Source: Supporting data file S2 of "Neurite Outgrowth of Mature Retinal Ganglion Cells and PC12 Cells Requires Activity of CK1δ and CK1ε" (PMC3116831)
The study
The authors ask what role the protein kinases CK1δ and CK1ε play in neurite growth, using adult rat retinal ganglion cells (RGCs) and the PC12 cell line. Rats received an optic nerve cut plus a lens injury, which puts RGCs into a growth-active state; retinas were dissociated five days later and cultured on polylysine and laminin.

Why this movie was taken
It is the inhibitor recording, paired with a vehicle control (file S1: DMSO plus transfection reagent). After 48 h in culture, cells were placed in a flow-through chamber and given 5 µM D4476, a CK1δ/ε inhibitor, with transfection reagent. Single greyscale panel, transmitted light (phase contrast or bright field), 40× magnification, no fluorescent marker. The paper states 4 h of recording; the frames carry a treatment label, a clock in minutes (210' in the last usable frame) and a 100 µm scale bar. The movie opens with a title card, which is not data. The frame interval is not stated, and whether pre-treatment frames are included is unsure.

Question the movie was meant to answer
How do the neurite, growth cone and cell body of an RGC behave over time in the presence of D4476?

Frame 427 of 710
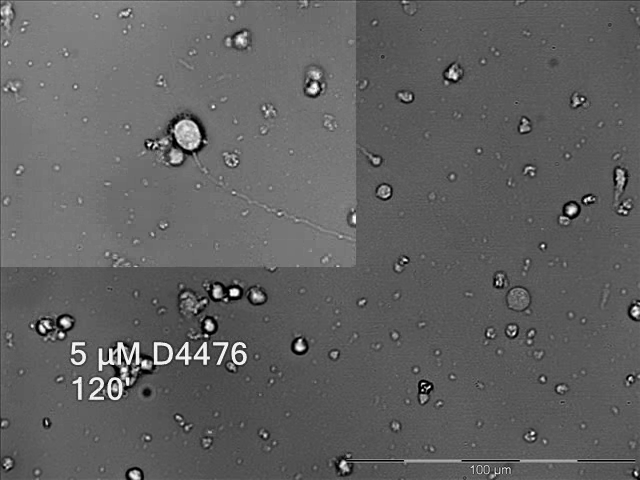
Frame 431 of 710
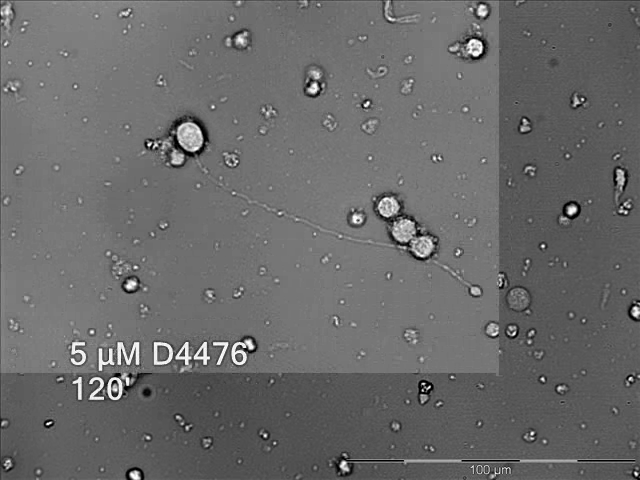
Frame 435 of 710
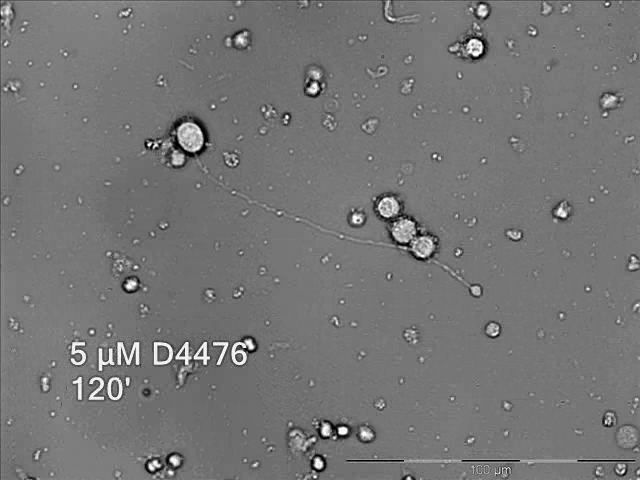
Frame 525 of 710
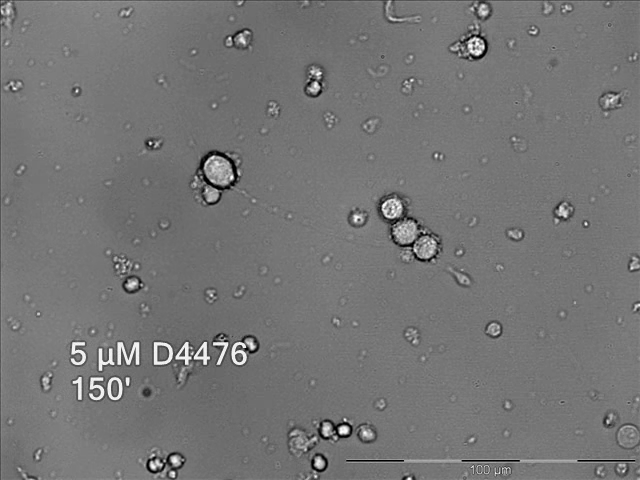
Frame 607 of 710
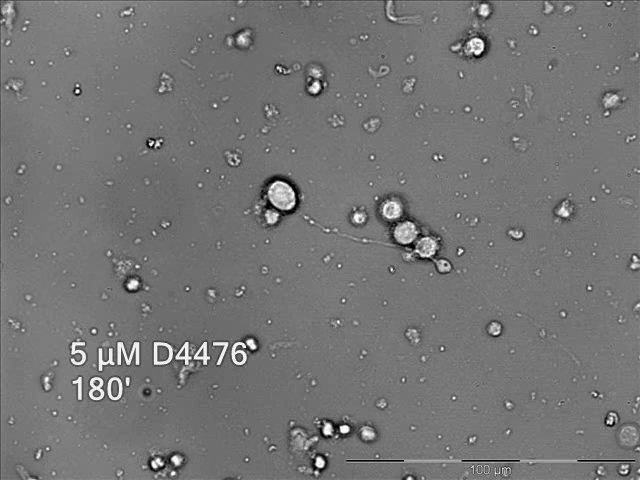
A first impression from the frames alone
The soma is hauled nearly 80 µm along its own axon while staying sharply bounded. Seen: the soma is stationary before the 0' label, has moved about 29 µm when it returns to view near 120', and then moves about 50 µm more while nearby particles keep their places. The background asks about neurites and growth cones and does not predict that the cell body would become the mobile end. Inference: shaft contraction, probably by actomyosin, outpulls the soma's laminin contacts, so loss of soma adhesion may be as important as growth cone collapse. An alternative is active soma migration along the axon, resembling somal translocation. The vehicle-treated soma stayed nearly still according to the notes, but there is one cell per condition.

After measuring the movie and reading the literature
A nerve cell body travels as its axon shortens
In the one drug-treated nerve cell filmed, the cell body moved about 75 µm across the dish as its axon shortened, and in the last two hours it moved more than twice as far as the axon tip, although what pulled or pushed it was not tested.

The soma travel is real in the 1 of 1 D4476 cell filmed; why it moves is not settled. The tests that would show towing (cutting the axon, blocking myosin, force or adhesion imaging) cannot be run here, and two measurements went against pure towing.

Before treatment the soma did not move relative to the background. When it returned to view near 120 min it lay 29 µm away, and it then moved 50 µm more while landmarks shifted about 1 µm. Net travel is 75 µm. The vehicle soma moved about 0.14 of its diameter, against more than five here.

Beads on the axon show what the shaft did. In two of four windows their speed fell smoothly from the soma towards the three-cell cluster: 0.39, 0.31, 0.16 µm/min, and later 0.15, 0.07, 0.06, 0.03. Static objects read near zero. Earlier, beads on both sides of the cluster converged. A shaft shortening towards a holding point predicts this. In the other two windows the soma ran at about 0.4 µm/min while beads farther along hardly moved, and only those beside the soma did. Late in the movie the shaft base loops and hooks at the soma, so it is slack there. The soma also ran 5-10 µm beside the old axon line, and the cluster cells were not perfectly fixed. I put shaft shortening, often local to the soma, at about 55%, and active somal movement at about 25%. Actomyosin, tension and loss of laminin contacts are untested, and so is whether the drug is responsible.

What does not depend on mechanism is a point about the plotted result. Between about 120 and 240 min the soma moved 50 µm and the tip 21 µm, so about 70% of the late approach of the two ends in this cell is soma movement. The paper plots neurite length as retraction and says the cell body remained unaffected, although its own Fig. 7C arrowheads mark the displaced soma. The single IC261 cell there also shifts roughly 20-25 µm, by eye. Fig. 6 adds counts but no soma positions.

Neurite tension moving cell bodies is known in self-organising cultures and migrating neurons, and axon contraction is well documented. What is left as new is one adult ganglion cell doing so while its axon shortens, and the caution it gives for reading the retraction curve.

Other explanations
(a) Active somal movement along the axon, pushing or gathering the shaft in front (about 25%). For: soma fast with the distal shaft still in 2 of 4 windows; hook and loops at the shaft base. Against: graded movement of shaft material in the other 2 of 4; the tip moves inward too. Not excluded.
(b) Local shortening or resorption of the proximal shaft into the soma with adhesion release (about 15%). For: the same two windows. Against: several beads persist and bunch in front of the soma. It overlaps with the best explanation.
(c) Toxicity or rounding that loosens the cell (about 4%). The soma stays bounded; the single ring measure fell from 19 to 16 px, and focus could do that. RGC counts were unchanged in Fig. 7B and for IC261 in Fig. 6C, but fell at 200 and 800 µM CKI-7 (Fig. 6B). D4476 is in none of these counts.
(d) Flow at 1 ml/h carrying a loose cell (about 1%). Against: residues, slowing near the cluster, other objects still.
(e) Stage drift or stitching (under 1%): landmarks agree to about 1 px.

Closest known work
Nearest opened: PMC3222678 (passages): neurites in tension link clusters, and in its model the stronger cell drags neighbours closer. Same: somata moved through taut neurites. Differs: many connected neurons, no inhibitor, no retracting axon.
PMC7490296 (opened, passages): in migrating neurons, leading-process tension and lower adhesion at the cell body move the soma. Same mechanics proposed. Differs: migrating neurons, extending process.
PMC6275320 (opened, passages): axons contract through myosin II and growth cones retract when adhesion is lost. Differs: movement is towards the cell body.
PMC3705140 (opened, passages): contraction pulls growth cones to the soma; the tip is mobile.
PMC4179426 (opened, passages): cannabinoid-induced myosin II retraction and rounding; no soma travel in the passages read.
PMC11790904 (search abstract only): membrane tension induces somal translocation.
Left as new: soma travel in one adult RGC with a shortening axon, and its share of the plotted retraction. Ten searches found no report of it; older papers outside the open collection could not be checked.

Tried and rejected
Automatic label-change detection failed. The windowed shaft correlation has a background of up to about 0.09 µm/min in blank windows, so its 435-525 values and the small ones near the cluster are not distinguishable from zero; beads were retracked individually. My earlier one-pass bead traces merged or jumped in places and are not used. My earlier statements that the shaft does not buckle and that the soma follows the axon exactly were wrong. The early kymograph path leaves the axon beyond about 140 µm and was ignored there. S1's 20 µm bar gives an implausibly small soma and conflicts with Fig. 7C, so soma diameters are used. Drift and stitching were rejected as causes.

